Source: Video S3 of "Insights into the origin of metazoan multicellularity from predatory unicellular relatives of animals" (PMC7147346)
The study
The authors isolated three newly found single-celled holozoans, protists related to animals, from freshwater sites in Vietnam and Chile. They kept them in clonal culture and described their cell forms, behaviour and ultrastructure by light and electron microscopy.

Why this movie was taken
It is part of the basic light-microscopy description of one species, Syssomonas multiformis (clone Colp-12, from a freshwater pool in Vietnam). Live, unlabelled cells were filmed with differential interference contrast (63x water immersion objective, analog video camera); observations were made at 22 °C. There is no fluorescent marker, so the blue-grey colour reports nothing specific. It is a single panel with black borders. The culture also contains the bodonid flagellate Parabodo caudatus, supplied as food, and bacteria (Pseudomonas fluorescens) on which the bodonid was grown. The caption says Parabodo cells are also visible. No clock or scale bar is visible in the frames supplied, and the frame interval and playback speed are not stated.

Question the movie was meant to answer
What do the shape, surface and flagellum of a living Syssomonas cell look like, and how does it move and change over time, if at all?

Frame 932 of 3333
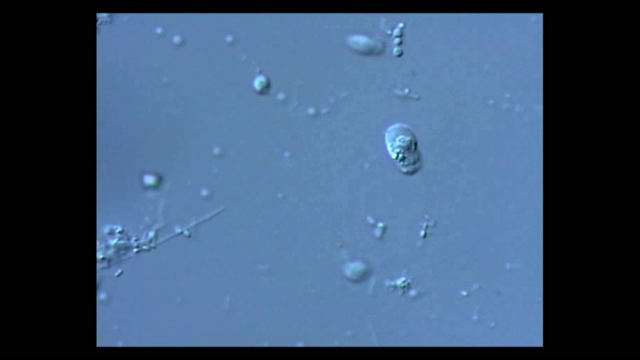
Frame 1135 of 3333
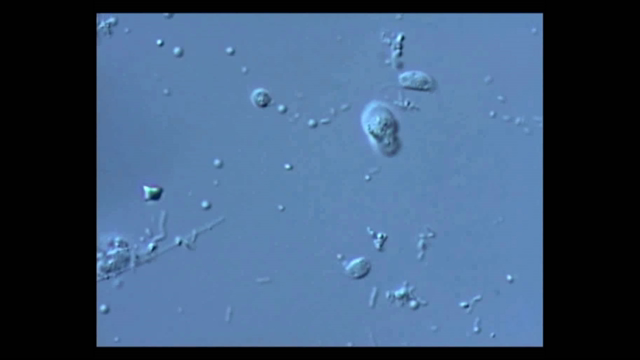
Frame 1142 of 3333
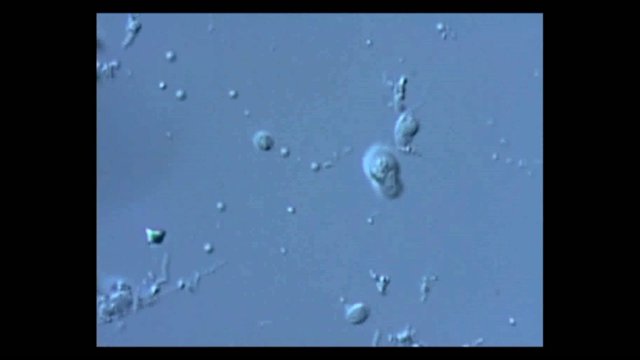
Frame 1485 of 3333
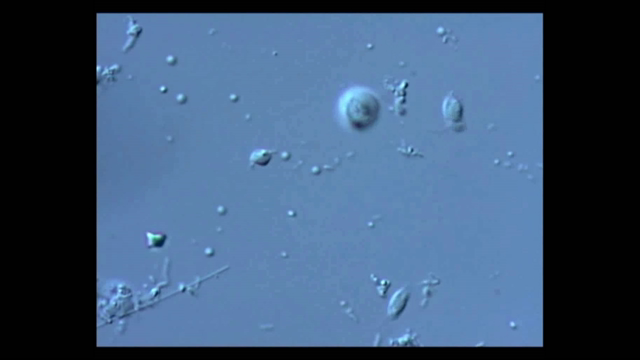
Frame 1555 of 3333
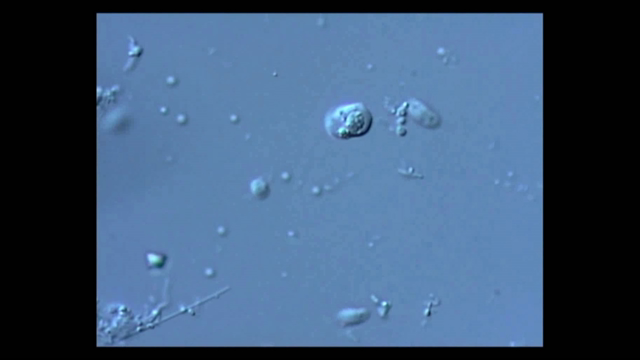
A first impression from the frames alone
One cell combines an amoeboid body with a retained, full-length, nearly passive flagellum. Seen: the cell repeatedly makes a smooth granule-free front (762-1333, 2000-2017, 2437-2476, 2761, 2952-3130), keeps a narrow rear, and creeps past fixed bacteria with that front usually leading. A long flagellum remains joined to the rear or flank and only bends or swings slowly. Established: opisthokont flagellates swim with a posterior flagellum, and many protists lose or resorb theirs when they become amoeboid. Inference: this is a true amoeboflagellate state in which flagellar and actin-based programmes coexist, and not just a swimmer resting on glass. That bears on whether the ancestor of animals could switch between flagellate and crawling forms.

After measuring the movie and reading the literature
Crawling cell keeps its trailing flagellum
In this movie one single-celled relative of animals creeps with a clear, blunt end usually leading while its long whip-like flagellum stays attached and shows no visible beating, which is the amoeboflagellate stage the authors named in the movie's own caption.

The mechanism cannot be tested here: there is no stain, inhibitor, adhesion image or three-dimensional record. What can be tested is whether one cell creeps with a clear end leading while a flagellum stays attached. It does.

The operator moved the stage by up to 62 px in one sampled step. After registration the cell's path is 478 px, against 58 px for a fixed particle. It goes up the field until about frame 1500, turns, and comes back down.

To ask which end leads, I scored the clear end in 24 shuffled, randomly rotated, unlabelled crops. Against displacement over about 190 frames, 21 of 24 lie within 60 deg and none beyond 120 deg, above every rotated-order null. Over about 95 frames the agreement drops to 16 of 24, with three beyond 120 deg. My earlier unblinded pass looked better (24 of 26) but had skipped the turn. An automatic measure did not beat its largest null, was negative in the turn, and failed on frames where the cap is plain. So the clear end usually leads on the long runs, less reliably moment to moment, and there are really only two runs and one turn.

The flagellum is attached in all 13 annotated frames. It lies to the rear or rear side, at a median 133 deg from travel, and its direction changes by a median 2.2 deg per six frames late in the movie. No waves are visible, but quick beats between sampled frames could be missed. It looks about three cell lengths long; my tracer agreed in only 2 of 9 frames, and 'full-length' has no reference.

Of four other movies opened, Video S4 shows a related state, a flagellated irregular cell that retracts its flagellum and is labelled an amoeba. Videos S1, S2 and S10 show no such capped, creeping cell in sampled frames.

The authors already say this. The caption calls the cell an amoeboflagellate; the text says beating slows and stops while the cells crawl with anterior lobopodia; Fig. 2j labels the lobopodium beside the long flagellum; Fig. 1c draws the reversible switch. Fig. 3a warns that some smooth area could be a food vacuole. The idea that an animal ancestor had amoeboflagellate cells is argued in a 2021 choanoflagellate paper.

The first reader saw correctly. The stage is well supported; coexisting actin and flagellar programmes are inference. Only small measurements from one cell are added.

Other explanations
1. Swimmer resting on glass, or a rigid body seen from changing angles (about 2%). For: repeated refocusing and tilt, especially before about 600. Against: cap and outline change while debris is in focus (2437-3049), with net travel.
2. Gliding or pushing by the flagellum with a passive body (about 4%). For: flagellum on the rear side; fast small beats could be missed. Against: slow sweep without visible waves, often 96-130 deg from travel, clear end leading. No inhibition test.
3. Stage drift (under 1%). Jumps are real, but the registered particle moves about 1/8 as far as the cell.
4. Clear end is DIC shading, a food vacuole or defocus (about 3% as the whole explanation). For: Syssomonas can hold a large anterior food vacuole (Fig. 3a), so the smooth lobe of the upward run may be partly vacuole. Against: it changes image side with travel, and the later caps have changing, lobed outlines (2437-2455).

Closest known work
PMC7147346 (source, opened at passages): same movie, same statement. Left as new: only my registered path, blind polarity count and flagellum angle, from one cell.
PMC7895527 (opened at passages; choanoflagellates, eLife 2021): confined cells become amoeboflagellate, then amoeboid; Choanoeca flexa blebs and migrates short distances without retracting its flagella; infers that the choanoflagellate-animal ancestor could make flagellate, amoeboid and amoeboflagellate forms. Same: protrusive cell with retained flagellum, same evolutionary argument. Different: confinement-induced, blebs, other lineage, molecular evidence.
PMC9097593 (search result only, not opened): calls the common ancestor of fungi and animals amoeboflagellate.

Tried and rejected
Granule-centroid polarity: failed a visible case. Unblinded angles: skipped the turn, replaced by the blind test. Whole-movie radial flagellum detector: missed a visible flagellum, so its blanks do not count. Ridge-traced length: 2 of 9 usable. Beat frequency: not measurable at this sampling with no clock. Strictly posterior flagellum: rejected, usually oblique.

